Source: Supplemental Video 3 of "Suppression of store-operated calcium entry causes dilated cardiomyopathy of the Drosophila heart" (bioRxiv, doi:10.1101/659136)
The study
Store-operated calcium entry is calcium influx triggered when internal calcium stores run low; STIM senses the stores and Orai is the channel. The authors use RNAi against Stim or Orai, driven in the heart, and measure heart contractility in larvae and adults.

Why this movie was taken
It is the larval control, a third-instar larva with tinC-GAL4 driving a non-targeting RNAi, to be compared with a matching Stim RNAi movie. Heart muscle cells express tdTomato under the R94C02 enhancer. The intact larva was briefly chilled, glued dorsal side down to a coverslip, left to recover for 10 min and imaged through the dorsal cuticle in longitudinal view. The single panel appears in inverted grayscale, as in the matching figure, so fluorescence is dark. Acquired at 200 frames per second and played at full rate; the printed clock runs from 0.000 to 5.980 s. Scale bar 50 µm.

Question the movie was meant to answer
How does the control larval heart move over time, and how wide is it when relaxed and when contracted?

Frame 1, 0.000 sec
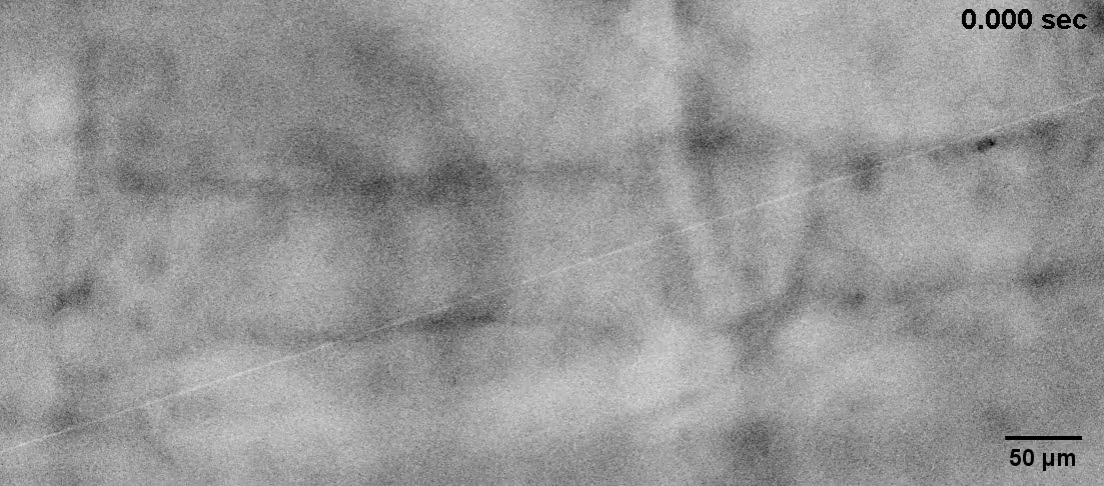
The larval heart is a muscular tube along the dorsal midline, one layer of paired cardiomyocytes around a lumen filled with hemolymph. In fly hearts generally, the beat is myogenic: excitation opens voltage-gated calcium channels, ryanodine receptors release more calcium from the sarcoplasmic reticulum, and circumferential myofibrils squeeze the lumen. SERCA then refills the store, and the wall relaxes, pulled open by its elastic matrix and attached alary muscles. The study asks whether Stim and Orai are also needed to keep that store full enough for normal contraction. Here tinC-GAL4 drives a non-targeting RNAi, so both should be intact, and this heart sets the baseline.

In this frame the tdTomato-labelled cardiomyocytes appear as two roughly parallel walls, seen edge-on, with a pale lumen between them. Denser patches along the walls are probably thicker cell bodies, perhaps around nuclei. Oblique bands crossing the tube partway along might be infolded ostial or valve cells, or overlying tissue; blur through the cuticle leaves this open. By the scale bar the walls stand roughly 85–95 µm apart, so the lumen is open. One frame cannot tell whether the heart is relaxed and filled (diastole) or partway through a stroke; the widest and narrowest widths in a beat will.

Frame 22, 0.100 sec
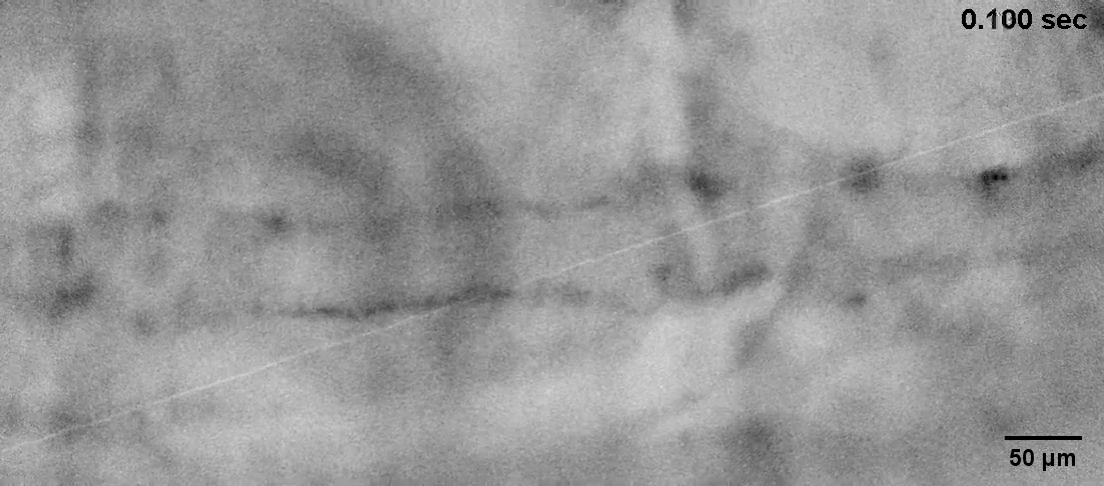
The cardiomyocytes are contracting and carry the heart into systole. Both walls move inward together from the very first frames, narrowing the tube from about 83–94 µm to 50–60 µm. With no pause before this movement, the opening frame probably caught a stroke already under way rather than diastole, so this interval cannot give the full shortening. Most of the visible shortening is done by about 0.07 s, after which the walls creep in only a few more micrometres and the lumen stays narrow but open. The end farther from the oblique bands comes close to its narrowest width about 0.01–0.02 s before the opposite end, hinting at a short conduction lag.

Underneath, calcium entry and store release have probably switched on the circumferential myofibrils, and the slow final creep would mean calcium still holds cross-bridges engaged. Some wall patches look denser, as bunched cytoplasm or a focus shift would produce; tdTomato does not report calcium. The oblique bands stay nearly still where they cross one wall, but their joined ends are drawn inward with the other. They are therefore coupled to the heart, by attachment or as part of it, and cannot yet be called either valve cells or outside tissue.

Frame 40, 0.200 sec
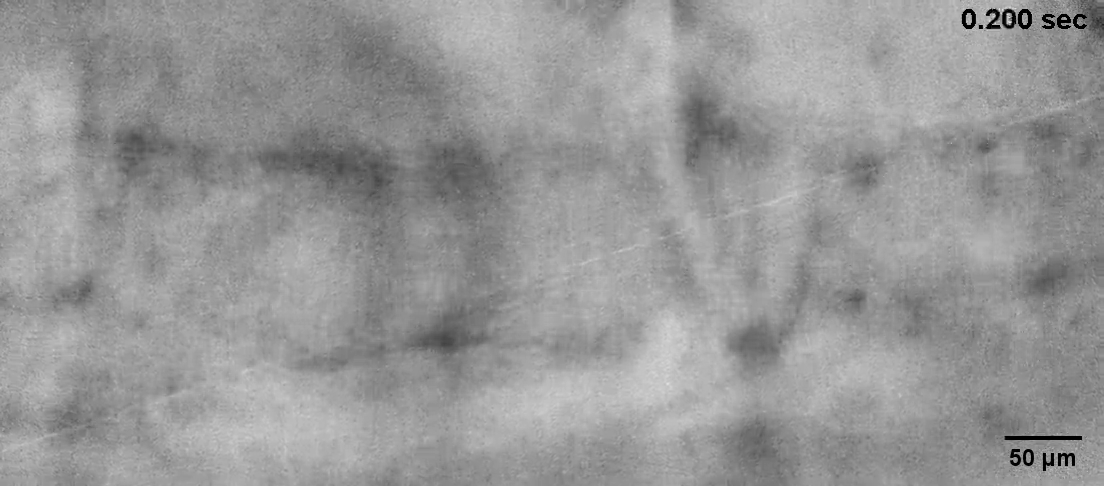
The cardiomyocytes switch off and the heart refills. The lumen holds its narrow systolic width of about 50–60 µm until roughly 0.14 s, then both walls swing outward. By 0.20 s the tube spans about 110–130 µm on the side farther from the oblique bands and about 90–100 µm at the opposite end, much of this gained after 0.16 s. Relaxation is staggered: the farther end yields first, reaching about 85 µm by 0.16 s while the opposite end still holds its contracted position. Calcium is probably cleared by SERCA and sodium–calcium exchange slightly earlier at one end, cross-bridges detach, and matrix and alary muscles pull the wall open. Blurring of the walls suggests they also move out of focus.

The tube is now wider than in the opening frame, confirming that the heart was already part-contracted then. The oblique bands lengthen and tilt as their joined ends ride outward with the wall, so they are probably valve, ostial or attached tissue rather than something lying free of the heart.

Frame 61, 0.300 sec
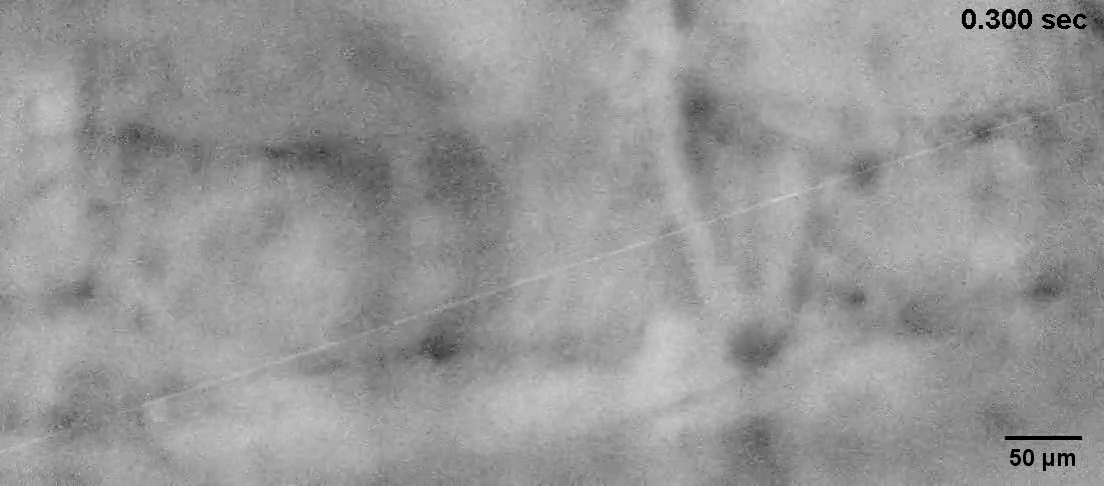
The heart finishes relaxing and settles into diastole, with the cardiomyocytes now essentially idle. After the fast recoil, both walls drift only another 5–10 µm outward each, mostly by about 0.25 s, then nearly stop. The tube reaches roughly 140 µm across, wall centre to wall centre, away from the oblique bands and about 105–120 µm near the opposite end, which relaxed last and still creeps slightly. The slowing suggests that most cross-bridges have detached and the wall is nearing a balance between elastic pull from matrix and alary muscles and resistance from the wall itself, while hemolymph fills the lumen. SERCA is probably refilling the store; tdTomato cannot show this.

Because relaxed width differs along the tube, shortening has to be judged at matched positions. Comparing this diastole with the preceding systole, the wider stretch opened from about 55–60 to 140 µm and the opposite end from about 50 to 105–120 µm, so both had shortened by more than half. The oblique bands stay extended toward the wall, so attachment remains plausible, though unproven.

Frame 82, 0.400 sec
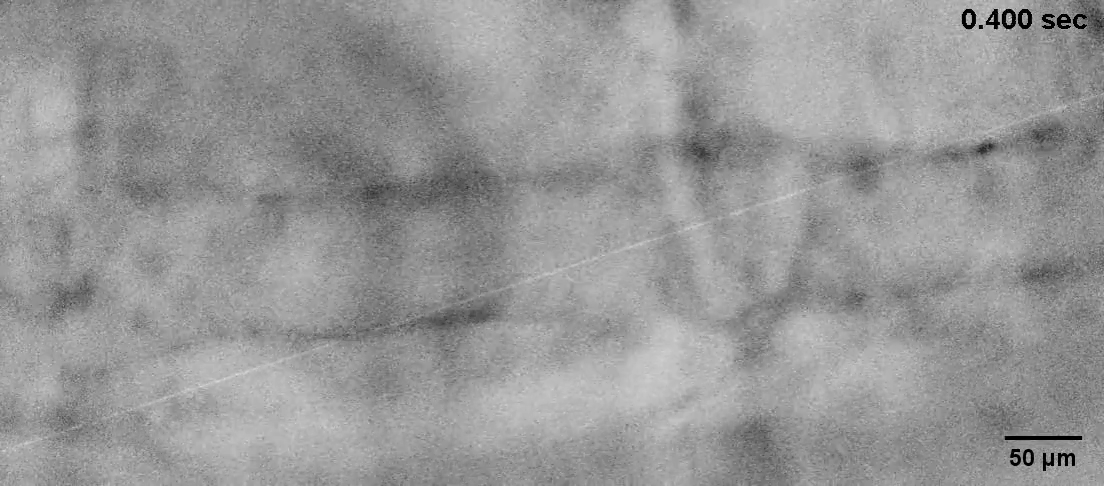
The cardiomyocytes start a second contraction, ending a diastolic pause. The walls stay almost still until about 0.35 s, then pull inward, faster after 0.37 s. Away from the oblique bands, the tube narrows from about 140 to 90 µm by 0.40 s; near the opposite end it narrows from about 105–120 to 82–93 µm, so systole is still developing. This shape closely matches the opening frame. Matching the two gives a period of roughly 0.39–0.40 s, or about 2.5 beats per second.

The wider end moves first, by 0.36–0.37 s, while the opposite end begins only afterward. As this end also relaxed first, excitation probably reaches it earlier and spreads along the tube with a lag of about 0.02 s. Renewed depolarization has probably opened calcium channels and triggered store release. A repeat after so short a pause would fit rapid calcium clearance and store refilling, though neither is measured here.

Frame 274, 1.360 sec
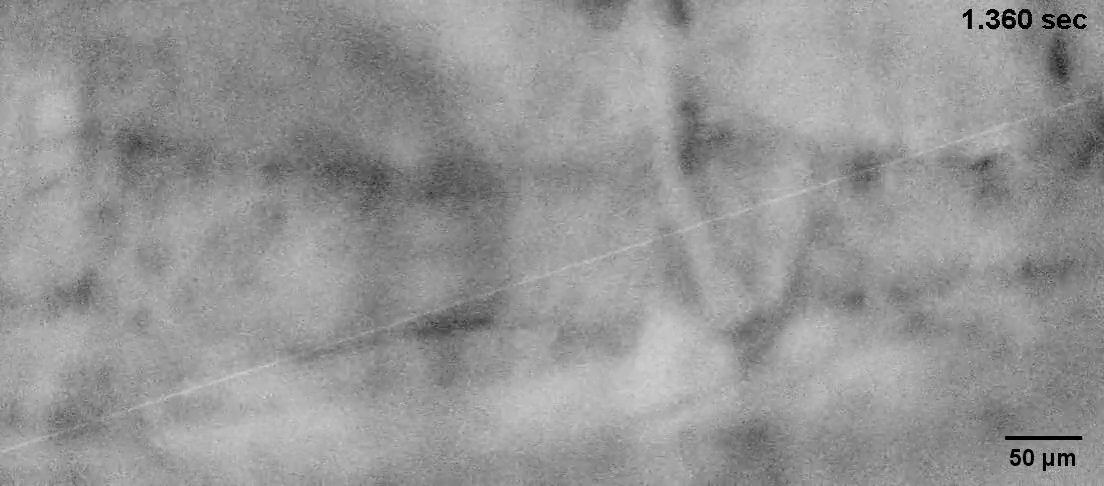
The control heart keeps a steady rhythm, and its cardiomyocytes are now partway through another relaxation. The half-contracted shape of 0.40 s returns at about 1.19–1.20 s, two beats later, and the current shape matches 0.96 s, so the period holds near 0.4 s (about 2.5 beats per second). In the latest beat, the heart stays broadly relaxed from about 1.01 to 1.15 s and contracts by 1.26 s; by 1.32 s the wider end is already yielding while the opposite end still holds systole. The wider end narrows from about 140 to 55–60 µm and the opposite end from about 105–115 to 45 µm, so matched positions shorten by roughly 60%.

The wider end again leads both contraction and relaxation, supporting a conduction lag. Repeatable full relaxation suggests calcium is cleared each beat and stores refill enough for the next, though neither is measured. The oblique bands move with the wall every cycle, but are paler than labelled muscle, so unlabelled attached tissue, perhaps trachea, now seems likelier than valve cells. From about 1.0 s a dense patch also darkens gradually beside the narrower end, outside the heart, without disturbing the beat; tissue there is probably shifting or coming into focus.

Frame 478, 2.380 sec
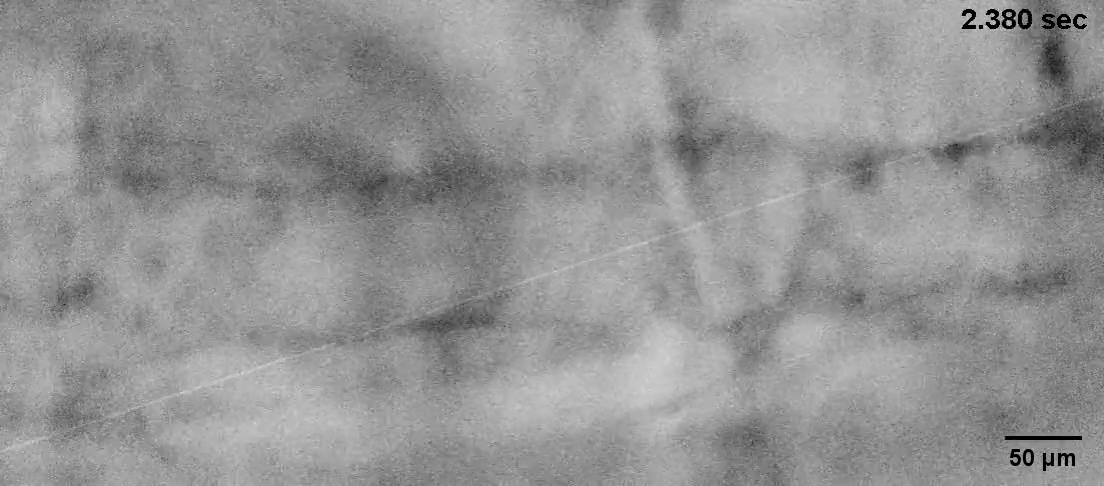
The control heart holds its rhythm and its range of motion, so cardiomyocyte excitation and calcium handling are probably in balance from beat to beat. The latest cycle again takes about 0.40 s, with similar early-contraction shapes at 1.98 and 2.38 s. The walls are near systole by 2.03 s and narrowest around 2.08 s, relax mostly between 2.13 and 2.18 s, and rest until about 2.34 s.

The wider end shortens from about 140 to 55 µm and the opposite end from about 105–115 to 45 µm, so shortening is about 60% at both. The wider end still leads: it has already reopened to about 80 µm at 2.13 s while the opposite end stays narrow.

Systolic width does not creep up, giving no sign of weakening calcium release, and diastolic width does not shrink, arguing against calcium lingering between beats. The patch outside the narrower end finishes darkening by about 1.6 s and then stays put. Two seconds cannot show whether Stim and Orai maintain this; that needs the Stim RNAi comparison.

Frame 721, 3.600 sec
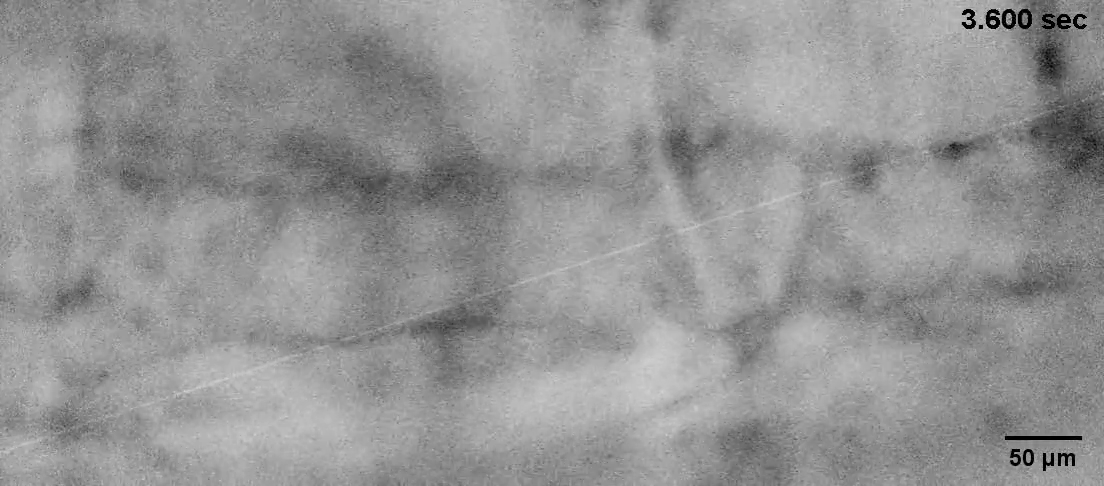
The control heart keeps cycling unchanged. Three more beats fit into these 1.22 s, at about 0.40–0.41 s each, and the walls at 3.20 and 3.60 s match the early-contraction shape of 2.38 s. In the latest beat, the wider end narrows from about 140 to 57 µm and the opposite end from about 105–115 to 47 µm, so shortening stays near 60%. Systole is deepest around 3.30 s. The walls have recoiled by 3.40 s, then rest until at least 3.55 s, so excitation, calcium release and removal are probably still balanced.

The wider end leads again: it is closer to its systolic width at 3.24 s and starts to yield by 3.34 s, while the opposite end stays narrow. In larvae generally, the broad heart chamber lies posterior to the thin aorta, and the usual beat is a peristaltic wave that starts at the tail end and drives hemolymph forward [PMC3003684]. The wider end is therefore probably posterior, although neither anatomical axis nor flow is shown.

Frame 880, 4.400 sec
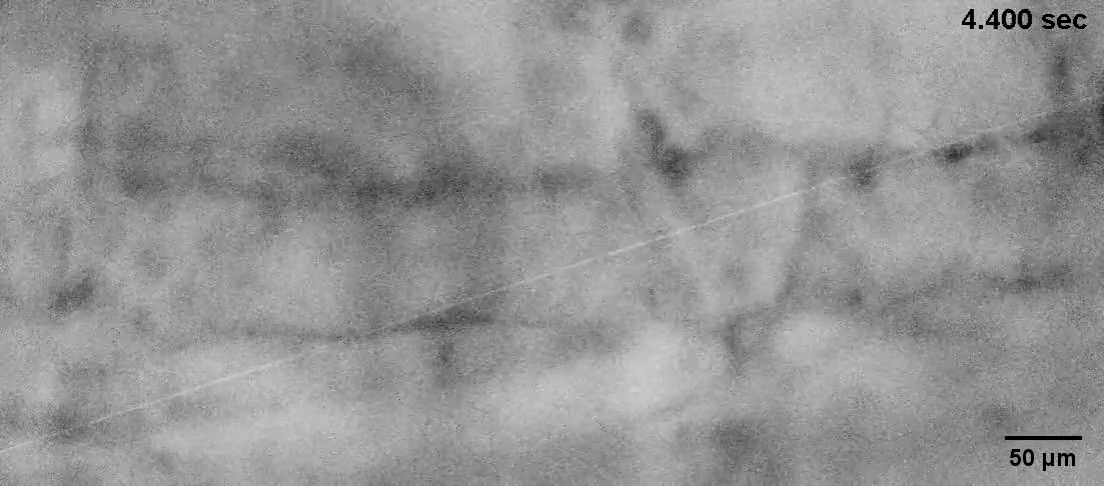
The control heart goes through two more beats with its contraction unchanged, so calcium release and removal probably still balance on each cycle. The current early-contraction shape is slightly tighter than at 3.60 s, which puts the period at 0.40 s or just under. In the latest cycle, systole is deepest around 4.09 s; by 4.14 s the opposite end still holds it, but the wider end has begun to yield. The cardiomyocytes have largely recoiled by 4.19 s and rest until at least 4.34 s. The wider end shortens from about 140 to 57 µm and the opposite end from about 110–120 to 45–50 µm, again roughly 60%. The wider end has completed more of its shortening at 4.04 s, so the conduction lag persists.

Slower movement appears outside this cycle: a dense patch beside the oblique bands shifts about 15 µm toward the wider end, most of it by 3.93 s, and one band fades. At about 4.15 s the dense patch outside the narrower end also pales to roughly half its contrast. Because the beat is unaltered, neighbouring tissue has probably moved or left focus, perhaps through body-wall or gut activity in this intact larva; this weakens the idea that the bands are valve cells.

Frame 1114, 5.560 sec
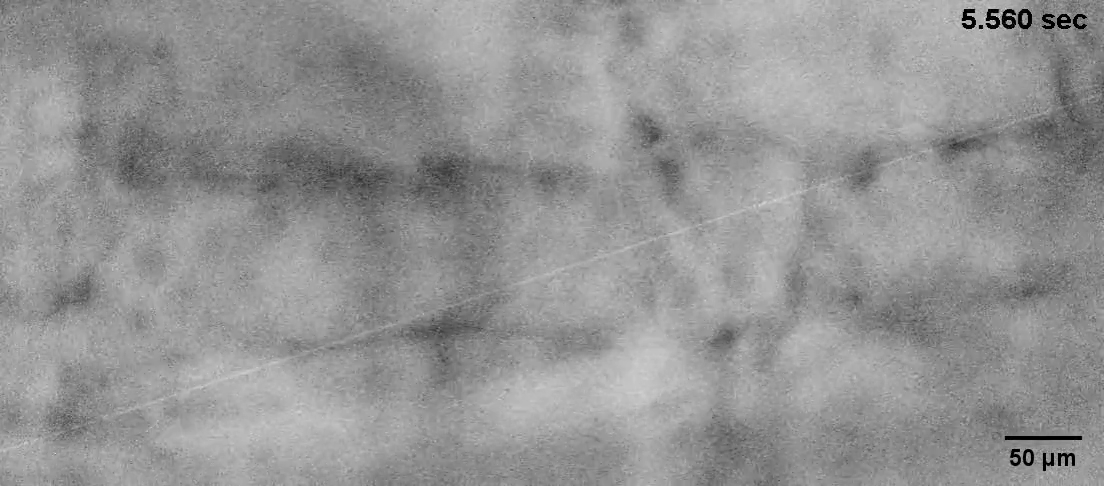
The control heart completes just under three more beats with no visible loss of rhythm or strength, so its cardiomyocytes are probably still clearing and re-releasing similar amounts of calcium each cycle. The current early contraction is slightly less advanced than at 4.40 s, consistent with a period of about 0.39–0.40 s (roughly 2.5 beats per second).

In the latest cycle, the tube is narrow at 5.26 and 5.31 s, has largely recoiled at its wider end by 5.36 s, and rests from about 5.42 to 5.52 s. The wider end shortens from about 140 to 55–60 µm and the opposite end from about 105–120 to 45–50 µm, again roughly 60%. At 5.36 s the wider end has reopened to about 110–120 µm while the opposite end is still near 80 µm. At 5.56 s the wider end has narrowed to about 108 µm while the other has barely moved, so the conduction lag persists.

The tissue around the oblique bands keeps drifting, though more slowly: the dense patch moves another few micrometres toward the wider end, while the dense tissue where the bands meet the opposite wall shifts about 10 µm the same way and separates into two clumps. The heart walls on either side stay in place along the tube and the beat is unaltered, so this tissue is probably sliding over or beside the heart.

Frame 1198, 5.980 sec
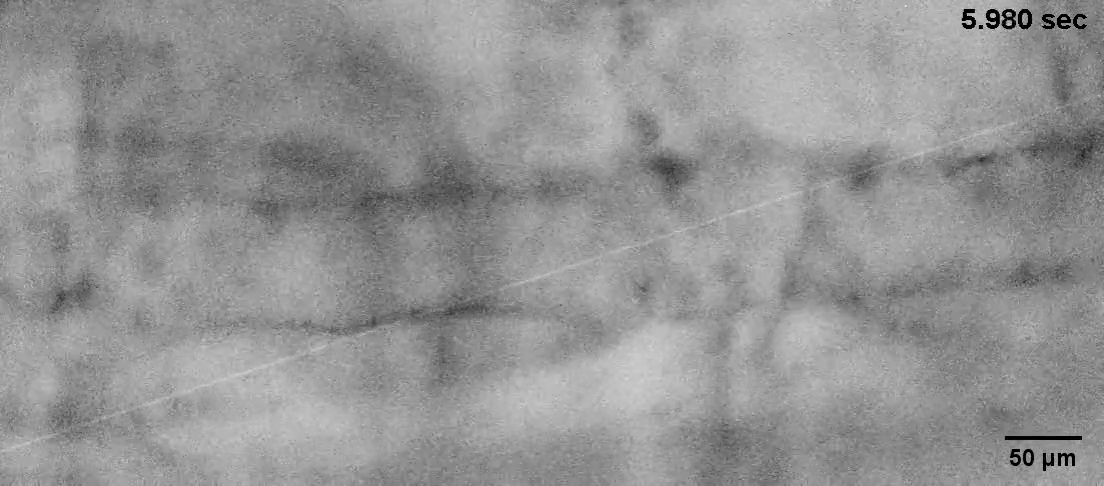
The control heart completes one more beat and ends more than halfway into the next contraction, so its cardiomyocytes keep rhythm and strength to the last frame. The tube is narrow at 5.64 and 5.70 s, has recoiled by 5.78 s, and rests almost unchanged until at least 5.92 s. The wider end relaxes to about 140 µm and contracts to about 60 µm, and the opposite end goes from about 105–125 to 45–55 µm, so shortening is again a little under 60%. By 5.98 s both ends are near 80 µm, but the wider end has covered more of its stroke, as a conduction lag predicts.

About fifteen cycles fit into the movie, near 0.40 s each (2.5 beats per second). Each fast squeeze, brief hold, quick recoil and rest probably reflects well-matched calcium release, clearance and refilling. Against this baseline, weak release in the Stim RNAi heart should leave systole wider, whereas slow clearance should narrow diastole or delay relaxation.

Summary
The larval heart is a tube of paired cardiomyocytes. In fly hearts generally, excitation lets calcium in, ryanodine receptors release stored calcium, and myofibrils squeeze the lumen. SERCA then refills the store while elastic matrix and alary muscles pull the tube open.

This control heart opens the movie already contracting. Its walls are near systole by 0.07–0.10 s and hold until about 0.14 s. They recoil by 0.20–0.25 s, rest until about 0.35 s, then contract again. Fifteen cycles follow to 5.98 s, each lasting 0.39–0.41 s, with no skipped beat and no trend in width. The wider end leads both contraction and relaxation by about 0.02 s, so excitation probably travels from there.

The steady rhythm and full reopening suggest that calcium release, clearance and refilling balance on each beat. None of these was measured, because tdTomato labels muscle and does not report calcium.

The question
The control heart beats regularly at about 2.5 beats per second, with a quick squeeze, brief hold, recoil and rest. Relaxed, it spans about 135–145 µm at the wider end and 105–120 µm at the narrower end. Contracted, it spans about 50–60 µm at the wider end and 40–50 µm at the narrower end, a shortening of about 60% at both. The frames at 0.000, 0.400, 1.360, 2.380, 3.600, 4.400, 5.560 and 5.980 s catch walls in motion, so they give neither extreme.

The movie answers the rhythm clearly and the widths approximately: relaxed walls are blurred, tissue overlaps one of them, and these are distances between wall centres, not clean lumen diameters. The matching Stim RNAi larva is wider when contracted (roughly 75–85 µm) and when relaxed (at least 155 µm) in its broad stretch, and beats faster, about 3.3 per second. One animal of each kind cannot show that Stim or Orai sustains the beat.

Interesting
1. The two ends shorten by nearly the same fraction despite different diameters, and the narrower end is narrower in both systole and diastole. Cardiomyocytes along this stretch may shorten by a similar share of their length. I am moderately sure of the pattern. Sarcomere imaging at matched positions would test it.

2. The wider end leads each beat. It is probably the posterior heart chamber, since the usual larval beat is a wave that starts at the tail end [PMC3003684]. About 0.02 s over nearly 0.5 mm would mean conduction of roughly 2–2.5 cm per second. I am fairly sure of the lag, less sure of the anatomy. Cardiac GCaMP imaging with the body axis marked would test both.

3. Tissue moves independently of the beat. A dense patch outside the narrower end darkens between about 1.0 and 1.6 s and half fades near 4.15 s. The patch by the oblique bands shifts about 15 µm, mostly between 3.5 and 4.3 s, and the tissue where the bands meet the far wall follows more slowly until the end. The walls on either side do not slide with it, so this is probably tissue over or attached to the heart, moved by body wall or gut. The bands lie between wide and narrow regions, so valve tissue is not excluded. I am unsure; valve, trachea and body-muscle markers would help.

